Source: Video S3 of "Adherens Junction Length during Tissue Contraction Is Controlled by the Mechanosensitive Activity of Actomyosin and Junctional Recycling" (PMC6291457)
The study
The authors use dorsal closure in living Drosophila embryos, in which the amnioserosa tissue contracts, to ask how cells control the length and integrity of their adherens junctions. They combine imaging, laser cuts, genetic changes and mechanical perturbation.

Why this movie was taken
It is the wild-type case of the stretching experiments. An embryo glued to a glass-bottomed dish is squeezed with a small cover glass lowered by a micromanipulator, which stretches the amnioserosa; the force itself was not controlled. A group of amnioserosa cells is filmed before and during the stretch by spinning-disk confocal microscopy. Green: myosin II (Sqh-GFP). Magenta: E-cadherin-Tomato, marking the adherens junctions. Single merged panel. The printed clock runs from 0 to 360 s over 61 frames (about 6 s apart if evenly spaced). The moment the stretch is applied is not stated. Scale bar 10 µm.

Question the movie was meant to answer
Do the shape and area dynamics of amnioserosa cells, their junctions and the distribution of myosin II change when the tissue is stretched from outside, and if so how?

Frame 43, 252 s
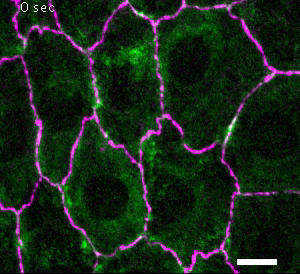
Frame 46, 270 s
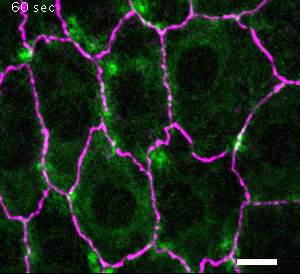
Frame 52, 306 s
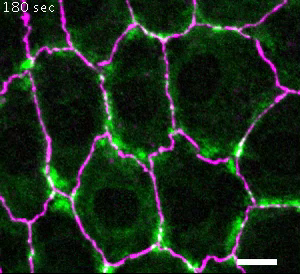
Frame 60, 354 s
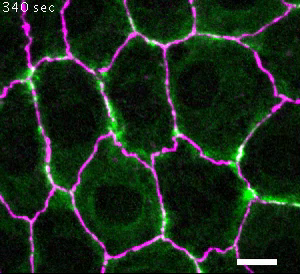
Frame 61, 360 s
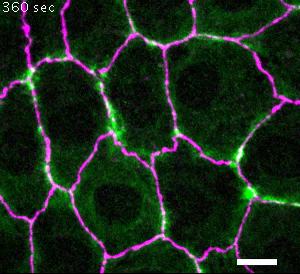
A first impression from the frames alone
Myosin patch appears to travel along one loaded junction and end at the next vertex. Seen: at clock 80 s a Sqh-GFP patch sits just inside the lower right corner of the central cell. It spreads up the side by 120-180 s, lies along the mid and upper border by 220-280 s, and is a compact focus at the upper right vertex by 320-340 s. My estimate is 12-14 µm in about 240 s, roughly 0.05 µm/s, while the vertices move much less. The notes described this only as a band concentrating at the vertex. Established: medial actomyosin is known to flow in epithelia. Inference: stretch may redirect flow or a wave of Rho activation along the junction, delivering myosin to the vertex. Only one border shows it clearly, and ordered assembly and loss would look the same.

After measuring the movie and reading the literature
One myosin patch shifts along a stretched border
On one cell border of one stretched fly embryo, myosin signal shifted about 6 µm in 160 s towards the next corner, where a separate myosin spot was already forming; 13 of 14 long-lived edge patches measured in that recording moved less than 5 µm.

First, the limits. This is one border, in one cell, of one embryo. The tests that separate transport from ordered assembly (marked myosin molecules, faster frames, actin or Rho markers) cannot be run on this movie, and there was no second stretched wild-type movie.

Stretching the amnioserosa stops its pulses and moves myosin from the cell centre to the borders. The first reader thought one patch then ran along a border to the next corner. I unrolled that border, registered to hand-placed vertices. The ordered shift is real: the signal centre goes from 0.21 to 0.73 of the border between 80 and 360 s, and the trailing edge follows. E-cadherin on the same border does not move with it, so drift is not the cause. A moving-patch fit gives 2.75 to 9.0 µm between 100 and 260 s, 0.039 µm/s; a perimeter tracker gives 0.046 µm/s.

The single 12-14 µm journey is not confirmed. Myosin at and beyond the end vertex passes half-maximum at 220-240 s, before the stretch of border just short of it does at 260 s, so that focus began separately. Whether the patch joins it depends on the fit: in one version it reaches 12.5 µm, in another it stalls near 9 µm and fades. The peak also jumps forward between 160 and 180 s, frame-to-frame correlation accounts for only about 2.3 of the 6.25 µm, and four fixed spots fit slightly better than one moving patch (R2 0.945 against 0.92). I put an advancing patch at 55% and a relay of local spots at 40%.

Nor is it a rule. Of 14 long-lived edge patches in five stretched cells, one moved 5 µm or more; one more, in the same cell, moved 4.8 µm; the median was 1.1 µm. E-cadherin RNAi gave 0 of 18, sampled at 30 s. The pre-stretch control is weak, and the Rab5DN measurement failed.

The paper prints this cell at 80, 160 and 240 s in Fig 2D and reports punctate junctional enrichment; the passages I read do not mention motion along a border, and its Fig 2G junction looks stationary. I did not view Figs 3-5 as images. The nearest paper for the motion, PMC5783953, shows moving, coalescing myosin-dense fronts in germband cells. What is left as new is one example of a similar shift along a stretched amnioserosa border, of untested cause.

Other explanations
1. Relay of neighbouring patches switching on and off in order: about 40%. For: three fixed Gaussians give R2 0.90 (70 parameters) and four 0.945 (88), the best value of all fits; one moving patch plus vertex spot gives 0.92 (82). The peak jump and the early vertex spot fit this rival. The paper reports punctate junctional myosin and myosin at E-cadherin gaps. Against: fixed spots need four components, two of them only 1.7 µm apart (6.9 and 8.6 µm), to follow the slow drift.
2. Drift, junction sliding or focus: under 5%. Registration keeps the shift; E-cadherin does not follow it. Focus in a single plane is not fully excluded.
3. Stretch redirects flow along borders, or a Rho wave delivers myosin to vertices: untested, and as a tissue-wide rule the count speaks against it (1 of 14 tracks of 5 µm or more; median net 1.1 µm). Under 5% as a rule.

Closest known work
Nearest overall: PMC6291457 (source, opened): same cell in Fig 2D and same relocalisation to junctions; adds no along-border motion in the passages read.
Nearest for the motion: PMC5783953 (opened, passages): theory and germband data for actomyosin-dense regions that nucleate, coalesce and move as localized fronts towards a junction. Same: compact moving myosin density. Differs: medial to junction, germband, no external stretch.
PMC5362241 (opened, passages): model of RhoA/NMIIA fronts and advection at the zonula adherens, MCF-7 cells; explains a stable zone. Same class of mechanism only.
Abstract only: PMC6037471 (vertex sliding along cell peripheries, germband).
Left as new: one instance of signal shifting along a stretched amnioserosa border. Eight searches of open titles and abstracts found no report of it; that is weak evidence of absence.

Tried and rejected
Automatic vertex tracking slid along junctions; replaced by hand-placed vertices. First watershed oversegmented; replaced by hand seeds. Fixed versus moving fits: undecided, four fixed spots fit best. The 5 µm threshold was chosen after seeing this case; just below it, a second track in the same cell moved 4.8 µm with no back-steps at 0.017 µm/s (angular coordinates, not registered), so a looser cut would give 2 of 14, in one cell. Before stretch: 0 of 5 tracks, but the 80 s minimum discards most short-lived foci, so this is a weak control. RNAi: 0 of 18, with no known traveller to prove the detector at 30 s. Rab5DN: no tracks at all and one outline lost two thirds of its area, a failed measurement. Release movie (mmc5): viewed only; myosin is at the same lower-right corner at 0-20 s and then spreads medially, not along the border.

